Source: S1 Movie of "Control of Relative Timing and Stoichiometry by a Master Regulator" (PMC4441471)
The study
The authors film single diploid budding yeast cells (S. cerevisiae, SK1 background) put into meiosis by starvation, and compare pairs of early meiosis genes that are all targets of one master regulator, Ime1.

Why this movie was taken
It is an example of the two-colour recordings. Rec8 (part of the meiotic cohesin complex) is fused to CFP and Dmc1 (a RecA homolog used in meiotic recombination) to YFP in the same cells, so each signal reports protein level. Cells sit in a microfluidic channel under flowing sporulation medium (SPM). Three panels: the caption gives left as Rec8-CFP, right as Dmc1-YFP, centre as CFP, YFP and DIC merged. Unsure: in the merge, green matches the left panel and blue the right, so the caption may have left and right swapped; merge colours are not stated. Frames are 15 min apart (32 frames, part of a longer recording); start time relative to the medium switch and scale are not given.

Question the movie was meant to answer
How does each protein's signal change over time in individual cells, and how do the two compare within and between cells?

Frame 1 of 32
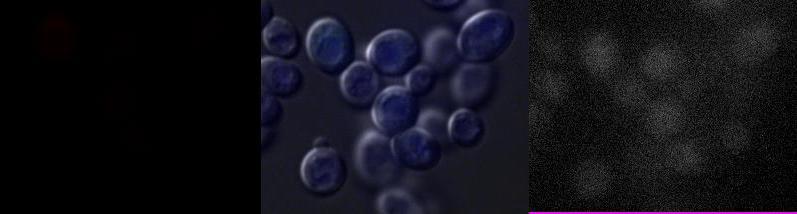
These are diploid SK1 budding yeast whose starvation in sporulation medium pushes them from mitotic growth toward meiosis. From other work, loss of glucose and nitrogen lets Ime1 accumulate, and Ime1 with Ume6 switches on the early meiosis genes. Among them are Rec8, the cohesin subunit that holds sister chromatids together and helps build chromosome axes, and Dmc1, the recombinase that loads on double-strand breaks to pair them with the homolog. Both proteins act in the nucleus, so induction should appear as a nuclear signal. Because one regulator drives both genes, filming the two fusions in the same cell asks whether they rise together and in proportion, and how much cells differ in onset.

Most cells have probably not induced either protein: one channel is essentially dark except for a trace filling the large oval cell at the edge of the group, and the other shows only a faint haze filling whole cell bodies, with no nuclear spot, as expected of autofluorescence. The large cell may therefore already be starting. Metabolic autofluorescence is usually stronger in the CFP channel, which, with the merge, hints that the hazy panel is Rec8-CFP and the caption is swapped; I will keep that provisional. Most cells are unbudded ovals, consistent with G1 arrest, though one still carries a small bud and may have to finish that division before entering meiosis.

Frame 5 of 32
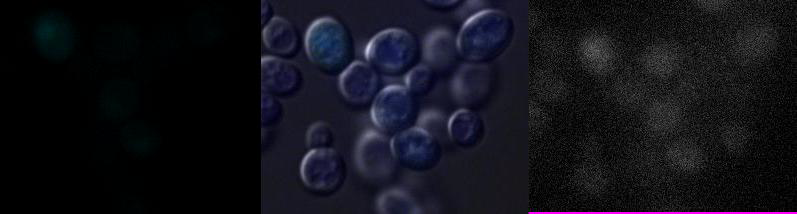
Starved cells are starting to make the early meiotic proteins, at different times. The large oval cell at the edge of the group leads: its signal in the formerly dark channel, Dmc1-YFP if the caption is swapped, roughly doubles over the hour from the trace it showed at the start, and several neighbours follow weakly. The leader's other channel, provisionally Rec8-CFP, brightens slightly too, above a haze that barely changes elsewhere. That fits one regulator switching on both genes, but the rise is too small to order them. Both signals now look stronger toward one part of the leader, perhaps its nucleus.

The budded cell instead enlarges its bud steadily and shows no clear induction. It is probably completing a mitotic cycle begun before commitment. In other work, G1 cyclins hold back meiotic entry by disrupting the Ime1–Ume6 partnership [PMC10939502], but cell-cycle stage was reported not to affect the timing of meiotic divisions across a population [cited in PMC5100854]. So the bud may explain this cell's lateness, or its Ime1 may simply be slow to rise.

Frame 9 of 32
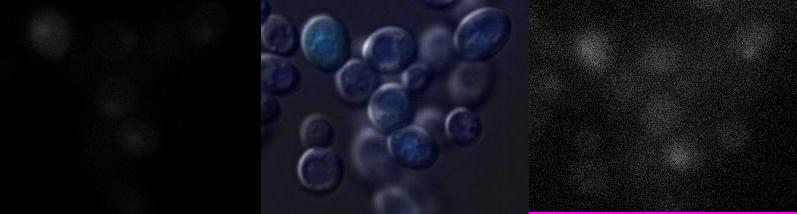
More cells are now moving from a diffuse background to a localized meiotic signal, as expected if the two proteins are accumulating in nuclei. In the hazier channel, still provisionally Rec8-CFP, the leader brightens and its signal tightens off-centre. The lower oval cell of the central cluster forms a compact spot over the last half hour, and the large oval cell at the far side of the group gains one at the end. Imported Rec8 loading onto chromosomes would produce this, although no DNA marker confirms the nucleus.

The provisional Dmc1-YFP signal is strongest in the leader and weaker in these two followers, so the same cells show both proteins, consistent with shared Ime1 control. It also fills much of the leader's cell body, probably because not all Dmc1 is nuclear or chromatin-bound. The round central cell and the oval cell beside the leader differ: each gains faint diffuse Dmc1 that begins to gather off-centre, with no matching Rec8 spot. A trickle of Dmc1 is thus the first sign of induction there, although the CFP haze could hide an equally small amount of Rec8.

The budded cell enlarges its bud further, mostly early in the hour, and still lacks clear induction, consistent with delayed meiotic entry.

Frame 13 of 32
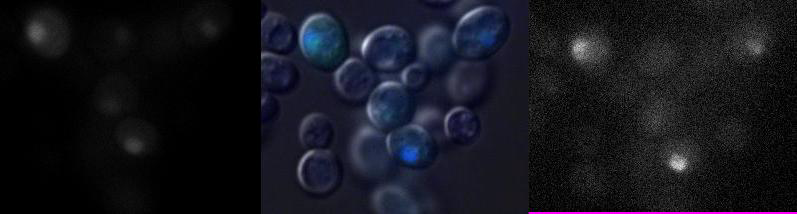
The three induced cells are now concentrating both meiotic proteins in the same compartment, very probably the nucleus. In the leader, the lower oval cell and the far-side cell, provisional Rec8-CFP sharpens into a compact spot, and provisional Dmc1-YFP now peaks at the same place. Rec8 is probably loading onto chromosomes around premeiotic replication. Dmc1 at the spot shows nuclear enrichment, but not that breaks have formed. The leader keeps much Dmc1 outside the spot, whereas Rec8 is more confined. That suits chromatin-bound cohesin and modestly supports the swapped labels.

The ratio differs between cells: the leader has the most Dmc1, but the lower cell has the brightest Rec8 spot. A shared regulator therefore need not fix one ratio, although focus matters, since the lower cell's spot dips and recovers between frames.

The round central cell and the oval cell beside the leader now hold a faint but definite Dmc1 spot, the same place in each from frame to frame, with at most a trace of Rec8. They have started the program at a low level while the strong rise seen in the three leading cells is still to come. The budded cell's bud has stopped visibly enlarging, still without induction.

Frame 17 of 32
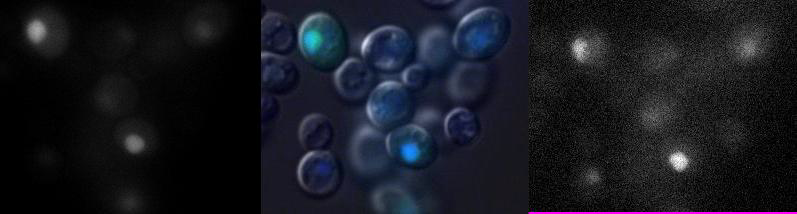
The induced cells keep building nuclear Dmc1, and the two proteins no longer rise in step. In the leader, provisional Dmc1-YFP brightens steadily at the presumed nucleus while Rec8-CFP changes little there, so the balance shifts toward Dmc1. The lower oval cell gains both. Rec8 may be approaching its chromosomal plateau while Dmc1 synthesis and import continue, but no break marker shows whether Dmc1 has assembled on DNA.

The mother of the budded pair, previously uninduced, now enters the program: a faint Rec8 spot appears mid-hour and sharpens, while her daughter stays dark. A much fainter Dmc1 spot comes up in the same frames, so here Rec8 climbs faster, rather than clearly starting first. An out-of-focus cell at the cluster's lower end gains Dmc1 late without clear Rec8, so no common order of first appearance holds yet.

The far-side cell's spot shifts, brightens, then blurs in both channels together, more likely nuclear movement through focus than protein loss. The round central cell still lags, with slight Rec8 concentration.

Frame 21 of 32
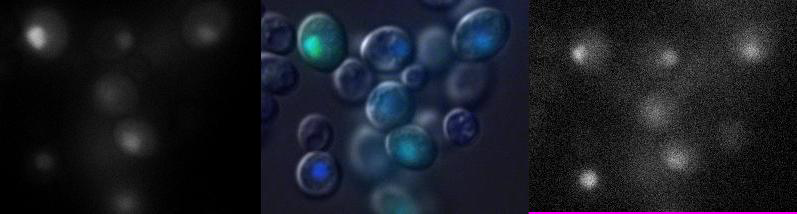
Two late cells are now accumulating Rec8 quickly while the early cells have already shifted toward Dmc1. In the mother of the budded pair, provisional Rec8-CFP climbs steadily into a bright compact nucleus, whereas Dmc1-YFP is only a faint spot that gains slowly. Her daughter stays dark. The oval cell beside the leader, which so far held only a faint Dmc1 spot, gains a Rec8 spot at the same place that becomes distinct mid-hour. A faster Rec8 rise is therefore now credible, perhaps because its promoter responds more strongly to Ime1, even where a trace of Dmc1 was detectable first. If the caption's labels are right, this order reverses. The round central cell also gathers both proteins into a compact nuclear spot that is clearest midway and then softens in both, probably through focus.

The lower oval cell's compact spot abruptly blurs in both channels, probably as its nucleus leaves focus, but the remaining signal favours Dmc1. The leader's balance also moves further toward Dmc1. Defocus alone should affect both proteins similarly, so Dmc1 is probably still accumulating. Rec8 cleavage at anaphase is unlikely: no nucleus visibly divides. The far-side cell sharpens, then blurs again, supporting focal movement.

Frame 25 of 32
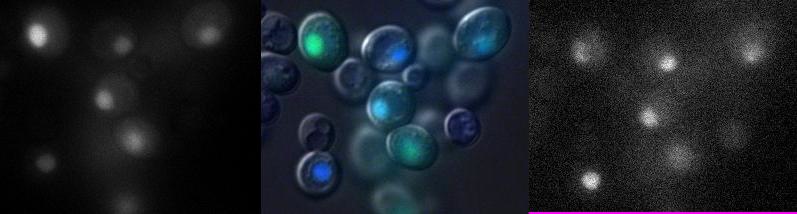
The leader and lower oval cell are moving past simple accumulation, with the two nuclear proteins now behaving differently. In the leader, Rec8-CFP (still provisional) turns from a compact spot into an irregular, curved patch with a darker gap, then fades into a weaker diffuse signal, while Dmc1-YFP stays bright and compact. Focus alone should blur both. Rec8 may be redistributing as meiotic chromosomes reorganize, or leaving them: in other work about half of yeast Rec8 is released from chromosomes in late prophase without cleavage [PMC6317811]. No nuclear division is visible to suggest anaphase cleavage. If the caption is right, Dmc1 is the protein dispersing, perhaps as recombination progresses. The lower oval cell also loses Rec8 relative to Dmc1, though defocus contributes, and the far-side cell gains Dmc1 while its Rec8 stays level.

The round central cell's nuclear spot returns to focus in both channels, then softens and sharpens brightly, so part of its apparent rise is optical. The oval cell beside the leader builds Rec8 with only a modest Dmc1 gain. The mother of the budded pair stays Rec8-rich as her Dmc1 edges upward.

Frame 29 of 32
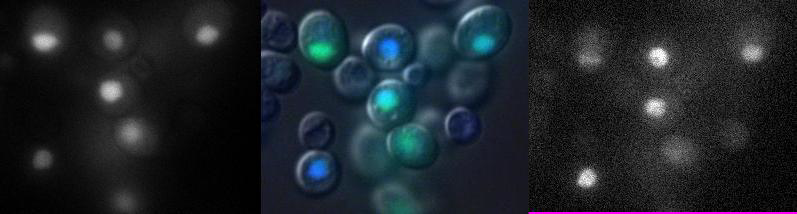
In cell after cell the balance is moving toward Dmc1, each on its own schedule. In the round central cell, provisional Dmc1-YFP climbs through the hour and ends as a large, bright nuclear signal. Rec8-CFP changes less, so this cell repeats the shift made earlier by the leader. The far-side cell does the same: its nucleus drifts in and out of focus, but Dmc1 in the cell as a whole rises by about a quarter while Rec8 stays level, and its Rec8 briefly takes a curved form like the leader's. The mother of the budded pair is still Rec8-rich, yet her nuclear Dmc1 rises by almost half; her daughter stays dark. The oval cell beside the leader jumps brighter in both channels at the start, probably partly refocusing, and its Dmc1 keeps climbing. Its Rec8 reaches the display limit, so an apparent plateau cannot be trusted.

The leader retains only weak, patchy nuclear Rec8 beside strong Dmc1, making real Rec8 decline more likely; bleaching alone would not spare the mother. Its nucleus shifts toward the cell edge and flattens into a short bar without separating into two. In other work, telomeres pulled along actin transiently stretch the nucleus in meiotic prophase [PMC8656277]; that, or an early division, could produce this shape.

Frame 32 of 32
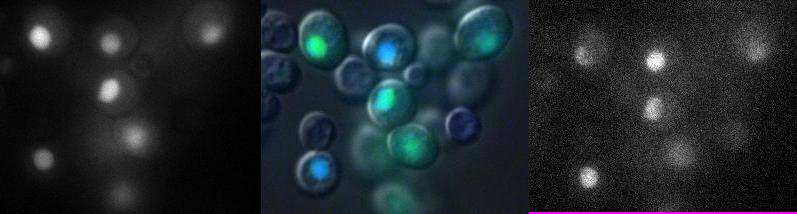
The round central cell now reorganizes its nuclear Rec8 (still provisional) much as the leader did: a full spot becomes notched, then a dimmer curved patch with a darker gap. Dmc1-YFP stays bright and fairly smooth across its slightly elongating nucleus, so defocus alone is unlikely. Rec8 may be tracing condensing prophase chromosomes, with the gap perhaps nucleolus, while much Dmc1 remains unbound in the nucleoplasm. This chromatin-like pattern modestly supports the swapped labels.

The leader's flattened Dmc1 bar rounds up within one frame and stays bright beside patchy Rec8, which fits transient nuclear reshaping better than early division. The far-side cell blurs and partly sharpens in both channels, again fitting focal movement, and its Rec8 shows a dark centre when it sharpens.

The cell beside the leader and the budded pair's mother still have bright Rec8, but in both nuclei Dmc1 climbs by about a quarter to a third in 45 min while Rec8 does not visibly rise, so the late cells are now shifting too; display saturation may hide some Rec8 gain. Her daughter stays dark. No in-focus nucleus has divided. Shared Ime1 control therefore yields co-expression, but staggered onsets and a faster Rec8 rise followed by a longer Dmc1 climb, so the ratio moves toward Dmc1 as each cell advances.

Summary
Starvation lets Ime1 switch on early meiosis genes, here the cohesin subunit Rec8 and the recombinase Dmc1. I read the haze-prone channel as Rec8-CFP, assuming the caption is swapped. Times count from the first frame.

At 0 h cells show mostly diffuse background, with a trace of Dmc1 in one large leader cell. By 2 h the leader, the lower oval cell and the far-side cell concentrate signal, probably in nuclei, and by 3–4 h both proteins peak there together. The round central cell and the oval cell beside the leader hold only a faint Dmc1 spot from about 2 h, and gain clear Rec8 nuclei by about 5 h. The budded cell first enlarges its bud, then the mother gains nuclear Rec8 at 3.5–4 h and is bright by 5–6 h, with little Dmc1 at first. From 4 h the leader's balance shifts toward Dmc1, and from 5 h its nuclear Rec8 weakens. The far-side, lower and central cells follow, and by the end even the mother and the cell beside the leader are gaining Dmc1 with no visible Rec8 rise. No in-focus nucleus visibly divides, so these cells probably remain before anaphase I.

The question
The movie answers partly. Both proteins accumulate in the same induced nuclei, as shared Ime1 control predicts, but onset differs by hours between cells: compare the leader (frames 1–9) with the mother (frames 15–25). Within all six traceable cells, Rec8 reaches half of its own maximum before Dmc1 does, by about 1 h in five of them and 0.1–0.3 h in the cell beside the leader. These gaps could be larger, because Dmc1 is still rising at the end. First detection gives no such order: a faint Dmc1 spot precedes visible Rec8 in the central cell and the cell beside the leader (frames 8–13), perhaps because haze hides low Rec8, and the two appear nearly together in the mother. Dmc1 keeps rising while Rec8 levels off or falls in the leader, lower and far-side cells (frames 18–32). The ratio therefore varies with cell and time, and much of its spread could reflect stage. Different display scaling, detection limits, focus and late Rec8 saturation prevent absolute stoichiometry. If the caption is right, the order reverses.

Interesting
1. The mother induces both proteins while her smaller daughter stays dark (frames 15–32), as does another small cell nearby. Earlier single-cell work tied timing to Ime1 level and found no effect of cell size or cell-cycle stage on the timing of meiotic divisions [cited in PMC5100854], so poor Ime1 induction is a likelier guess than a size threshold, although that work concerns timing rather than whether a cell enters. The contrast is clear, but its cause is a guess. Test: track Ime1 and cell volume in many mother–daughter pairs.

2. Nuclear Rec8 becomes a curved patch with a gap while Dmc1 stays compact (leader, frames 22–25; central cell, frames 30–32; briefly the far-side cell, frames 26 and 31). Rec8 may outline prophase chromosomes around the nucleolus. In the leader its nuclear excess also falls by roughly 40% from its plateau as Dmc1 rises, reminiscent of the cleavage-independent Rec8 release known in late prophase [PMC6317811]. Confidence is moderate for the pattern, low for its cause. Test: z-stacks with histone and nucleolar markers, plus an ndt80 arrest or non-cleavable Rec8.

3. The leader keeps substantial Dmc1 signal outside its nucleus (frames 9–32), but it falls from about half of the nuclear level at 2 h to about a fifth at the end. Synthesis may outpace import at first, or the fusion may be cleaved or out-of-focus light may contribute. Confidence is low to moderate. Test: a nuclear marker, confocal imaging, blots for free YFP, and spo11 cells to ask whether breaks alter retention.

